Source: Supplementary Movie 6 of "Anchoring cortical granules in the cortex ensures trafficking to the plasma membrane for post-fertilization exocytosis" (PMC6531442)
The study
The authors film cortical granules, small secretory vesicles about 200 nm across that release the protease ovastacin after fertilization, in living eggs of transgenic mice. They examine how the granules behave between the actin-rich cortex and the plasma membrane.

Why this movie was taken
To look at the motor protein non-muscle myosin IIA together with the granules. The egg carries an ovastacin-mCherry transgene (granules, red) and an EGFP knock-in of myosin IIA (green); F-actin is labelled with the live probe SiR-actin (magenta). Where red and green overlap, the merge looks yellow. The zona pellucida was removed and the egg was activated with strontium chloride, without sperm, to trigger exocytosis. Single merged panel, diffraction-limited TIRF microscopy, showing only about the 250 nm nearest the membrane against the coverslip. The printed clock runs from 0 to 300 s; 61 frames, so about 5 s apart (the paper gives 5 s in one place and 10 s in others). Scale bar 5 µm.

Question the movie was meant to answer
Where is myosin IIA relative to the granules and actin near the membrane, and how do the three signals change over 5 min?

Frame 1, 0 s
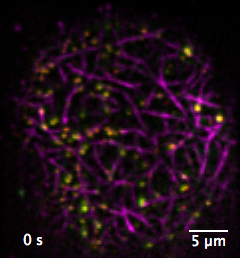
The mouse egg holds its cortical granules beneath the plasma membrane, ready to fuse and release ovastacin. In normal fertilization, sperm-triggered calcium oscillations drive this secretion, and ovastacin then cleaves ZP2 in the zona pellucida so that further sperm cannot bind (PMC5293279). Here strontium takes the sperm's place in raising calcium, and the zona is gone, so the movie can report granule behaviour but not the zona block. Cortical actin could act as a barrier to the granules, a scaffold or a track. Myosin IIA, which crosslinks and contracts actin filaments, could hold granules in place, move them or help them fuse.

At time zero the egg has an open, irregular mesh of F-actin bundles close to the membrane, with junctions and micrometre-wide gaps. Ovastacin-loaded granules are still plentiful, with over 100 resolvable spots. Only about a quarter lie on a visible bundle, roughly what chance placement would give, so most sit in the gaps, where any actin holding them is too fine to see. Myosin IIA is concentrated in puncta rather than coating the cables: about nine in ten puncta overlap ovastacin, and about seven in ten ovastacin spots have myosin. The ratio of the two varies, suggesting that myosin associates with the granules to differing degrees. At this resolution, overlap means proximity, not proven binding, and the largest spots may be several granules. Whether calcium has already risen cannot be told from one frame.

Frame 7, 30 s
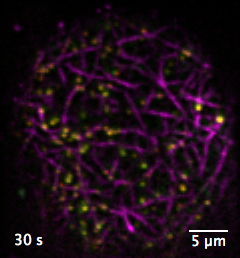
The egg's actin mesh and most of its granules hold steady over these 30 s, so there is no sign yet of mass secretion. The main bundles and junctions persist, and most puncta carrying both ovastacin and myosin IIA barely move, as expected if the cortex restrains them.

A few sites do change. Near the upper edge, a compact cluster of granules dims a little, then abruptly loses its brightest part between 25 and 30 s: myosin IIA falls by over a third and ovastacin by about a third in one 5 s step, leaving an elongated remnant with both signals. A myosin-rich cluster at the end of a lower bundle fades from about 20 s and also drops by 30 s. A granule leaving a cluster, by fusion or by retreat from the thin illuminated layer, fits the abrupt loss of both signals; no spreading ovastacin cloud decides between them. In a nearby gap, a faint spot brightens in both signals from about 25 s, probably because a granule with its myosin moves closer to the membrane, although myosin recruitment could contribute.

Beside the right-hand actin junction, the two signals of one granule separate at 10 s and then realign. If the channels were recorded in turn, granule movement could produce this, so it does not show that myosin detached.

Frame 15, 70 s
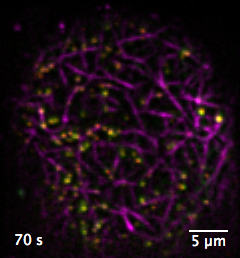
The egg's cortex still restrains most granules, but a few now make short moves with their myosin IIA. Beside the right-hand actin junction, a bright granule stays close to its place until 55 s, then lies about 0.7 µm farther into the gap by 70 s. At 65 s its myosin IIA is already near the new position while ovastacin lags behind, and then the two realign. A granule in a central gap shifts by a similar distance after 55 s, again with myosin leading. This supports sequential recording of a moving granule, rather than detachment. The granules may have slipped a tether or been pulled; carrying myosin does not prove that myosin drives the motion.

Left of centre, the upper granule of a close pair behaves differently. It shifts about 0.4 µm onto the edge of an actin bundle by 70 s and keeps most of its ovastacin, while its myosin IIA falls to about half. Contact with a bundle therefore does not go with myosin gain here; the granule may be shedding myosin, or trading places with a myosin-poor neighbour.

The main actin bundles persist, so wholesale disassembly is not needed for these moves. A granule-myosin cluster right of centre dims in both signals, by fusion or retreat from the membrane, but mass secretion is still not visible.

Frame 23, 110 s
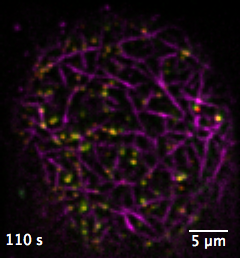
The egg's cortex lets a few granules shuttle over short distances while most stay put, so these granules look loosely confined rather than driven steadily one way. The granule by the right-hand actin junction, which had slipped into the gap, returns about 0.5 µm toward the junction, mostly between 85 and 90 s, with its myosin IIA. At lower right, a bright granule with myosin separates by 85 s from a weaker, ovastacin-rich spot, then settles beside a neighbour about 1 µm away. The original spot therefore probably held at least two granules. The granule in the central gap also drifts about 0.6 µm.

Near the lower-right edge, another granule is stable until 90 s, its two signals separate at 95 s, and it is absent by 105 s. Being in motion just beforehand makes retreat or sideways escape plausible, but fusion is not excluded. The main actin bundles persist, with minor bending, so local pulling or thermal motion within the mesh could explain these moves; mass secretion is still not visible.

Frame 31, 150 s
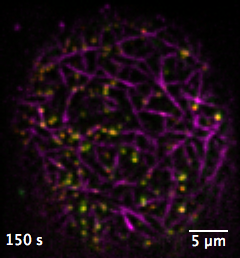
The egg's cortex still holds most granules in place, and some granule signals now strengthen near the membrane rather than disappear. At lower right, a site whose weak spot has almost faded at 135 s carries a bright granule with myosin IIA at 140 s, brighter still at 150 s. The ovastacin-rich spot between it and the granule pair above also brightens from about 130 s. With both signals rising, approach toward the membrane or sideways arrival is the simplest reading, though new myosin recruitment cannot be excluded.

Inside the small actin ring at right, a myosin-poor ovastacin spot builds up by 130 s and fades by 145 s, more like a brief visit than fusion, though release is not excluded. So losing a spot need not mean secretion.

Beside the right-hand junction, the granule's two signals separate and realign repeatedly with little net travel, supporting a moving but confined granule. Its myosin IIA is meanwhile declining: by 150 s it has about half the myosin of the first minute but about four fifths of the ovastacin, while the granule at the right edge keeps its ratio. Sinking should dim both signals nearly alike, so the granule is probably losing myosin, or a myosin-rich member of a cluster. The main actin bundles persist, and mass secretion is still not visible.

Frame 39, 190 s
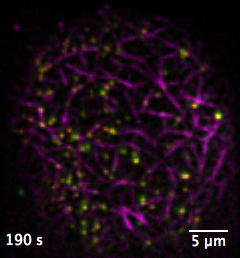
The egg's cortex keeps most granules confined while letting them rearrange at close range. At lower right, the granule pair points toward the ovastacin-rich spot beside it at 155 s, is tilted by 175 s, and lies almost at right angles to its first direction by 185–190 s, with its centre moving about 0.5 µm. Two neighbours probably swing around each other, perhaps held by a shared tether or actin that is too fine to resolve. Their changing signal offset again fits motion between recordings.

The two nearby sites that had brightened now fade. The ovastacin-rich spot weakens, mostly after 185 s. The newly arrived granule dims unevenly, and its myosin IIA nearly vanishes at 160 s before returning at 165 s, while its ovastacin stays visible, so a single frame without myosin is no proof of lasting loss. Movement toward and away from the membrane could explain rise and fall; partial release from a cluster remains possible. The spot inside the actin ring also reappears at 175 s, favouring repeated visits.

Beside the right-hand junction, the granule's myosin IIA keeps falling and is well under half its early level by 190 s, whereas ovastacin remains strong.

Actin remodels locally too: in the lower V-shaped bundles, one arm dims as the other strengthens. The wider mesh persists, with no sign of mass secretion.

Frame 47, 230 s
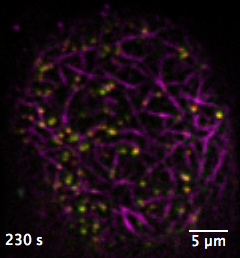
The egg's cortex still confines most granules, but one in a central gap makes a sudden jump. From 205 s its two signals separate back and forth along one line while it stays near its place, as if it wobbles on a tether; then by 230 s it lies about 1.3 µm away along that line, up against and partly overlapping its weaker neighbour, close to an actin bundle. At 225 s its myosin IIA is about 0.6 µm ahead of its ovastacin, and they overlap again by 230 s. That gap is several times a granule's width, so the granule probably moved between the two recordings. Whether it was pulled or escaped a tether is unclear.

At lower right, the ovastacin-rich spot that had faded recovers after 205 s, regaining both signals. This weakens partial release as the cause of its earlier fading and favours movement in depth. Another ovastacin-rich granule with weaker myosin becomes distinct at the end of a short bundle farther up by 205 s and remains, probably arriving from deeper or alongside.

A lower granule near the V-shaped bundles dims, especially its myosin IIA, but retains some ovastacin, so complete release is not evident. The main mesh persists, with no sign of mass secretion.

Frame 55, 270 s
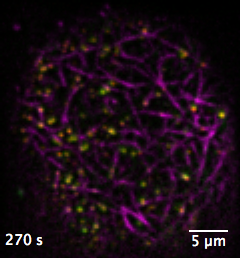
The egg's cortex still confines most granules, but the one that had jumped across the central gap loses most of its signal abruptly. It keeps ovastacin and myosin IIA through 255 s, lying over its weaker neighbour. By 265 s it is reduced to a small ovastacin spot with little myosin against the actin bundle, and the neighbour, about as bright as before the jump, is again distinct about 0.8 µm away; both remain at 270 s. The jumped granule has thus lost roughly two thirds of its ovastacin signal and most of its myosin within 10 s. If it was a cluster, one member may have fused or left; a single granule could have released part of its contents or sunk while shedding myosin. No spreading ovastacin cloud shows fusion, and because the remnant stays myosin-poor, recording delay alone is a weak explanation.

At lower right, the ovastacin-rich spot that had recovered drops sharply between 240 and 245 s and is essentially gone by 260 s. Its repeated rise and fall favours movement in depth, though final release is possible. The pair above it remains. At the right edge, one granule's signals separate at 250 s and realign by 255 s.

The V-shaped actin bundles again shift strength between arms, while the wider mesh persists without mass secretion.

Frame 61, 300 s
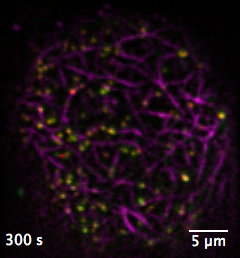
The egg ends the movie with its cortex still confining most granules, without mass secretion. On the left curved actin bundle, a granule appears at 285 s with both ovastacin and myosin IIA and brightens in steps; at 300 s its ovastacin almost doubles while its myosin hardly changes. A granule probably approached the membrane with some myosin, and an ovastacin-rich one then joined it or more ovastacin came into view; with no later frame, release cannot be tested.

Beside the right-hand junction, the confined granule slides about 0.6 µm, mostly alongside the junction, and is clearly dimmer at 300 s, consistent with sinking, though partial release remains possible. The lower-right pair keeps swinging without separating, and the ovastacin-rich spot near it does not return.

Over 5 min, about seven in ten granule spots have myosin IIA beside them at the start and at the end, including many that move. Myosin therefore seems to travel with most granules, but a few lose it, and whether it tethers or drives them remains unproven. The main actin mesh persists, its bundles about a fifth dimmer, from bleaching or slow thinning. In other strontium-activated ovulated eggs, secretion becomes detectable only 10–20 min after strontium (PMC6310882), so the main response may lie outside this recording.

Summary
The activated egg keeps its ovastacin-loaded granules loosely confined within a thin, long-lived cortical F-actin mesh, and about seven in ten granule spots have myosin IIA beside them throughout. From 0 to 30 s nearly all hold their places, though an upper cluster abruptly loses part of both signals by 30 s. From 55 s a few hop about 0.5-1.3 µm with their myosin: the granule by the right-hand actin junction shuttles out and back (70-110 s), a lower-right pair swings around itself (155-190 s), and a central-gap granule jumps about 1.3 µm (by 230 s), then loses most of both signals between 255 and 265 s, leaving a myosin-poor remnant. Other granules appear to approach and leave the membrane. One ovastacin-rich spot brightens, fades, recovers and is gone by 260 s, so signal loss need not mean secretion. Across the egg, local gains and losses of signal are about equally frequent. Actin remodels locally, as in the V-shaped bundles, but most of the mesh is still there at 300 s, with bundles about a fifth dimmer, from bleaching or thinning. In normal fertilization calcium triggers granule fusion; here no mass secretion is visible, and individual fusions cannot be confirmed or excluded. Strontium-activated eggs in other work begin detectable secretion after 10-20 min (PMC6310882), and in this study's whole-egg movie the granule rim is intact at 10 min and mostly lost by 20 min, so 5 min may simply be too short.

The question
The movie answers partly. About nine in ten myosin IIA puncta overlap ovastacin, with little myosin along the bundles (0, 70, 150, 230, 300 s). Only about a quarter of these puncta lie on visible bundles, close to chance. Over 5 min, most pairs persist and many move together, while the actin mesh largely remains and the granule population is not emptied. The association is not fixed: the granule by the right-hand junction loses over half its myosin between 90 and 170 s but only about a quarter of its ovastacin, while its right-edge neighbour keeps its ratio. Brief separations followed by realignment (65-70 s, 225-230 s) fit motion between sequential recordings, since the myosin offset tends to point where the granule goes next. TIRF resolution cannot prove binding or show whether myosin coats a granule, and without myosin perturbation its role as tether, motor or fusion aid stays open.

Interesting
1. A few granules become myosin-poor while ovastacin remains: one that shifts onto a bundle left of centre (65-75 s), the junction granule (90-170 s) and the remnant in the central gap (after 260 s). They may shed myosin, or a myosin-rich member may leave a cluster. Confidence is moderate that the ratio changes, low on meaning. Test: simultaneous two-channel recording, with a pH-sensitive ovastacin reporter for fusion.

2. Granules revisit the membrane layer and hop while the mesh persists, suggesting repeated untethering or fluctuating confinement by actin finer than the visible bundles. Confidence is moderate; clusters blur identity. Test: fast three-dimensional tracking with and without myosin inhibition or mild actin disruption.

3. Granules are denser on the left than at the upper right, where bold actin bundles remain, from 0 to 300 s. This could be a border of the granule-free domain known over the mouse egg's spindle (PMC3228701), or uneven contact with the coverslip. Confidence is low. Test: label DNA and membrane, and image the whole egg.

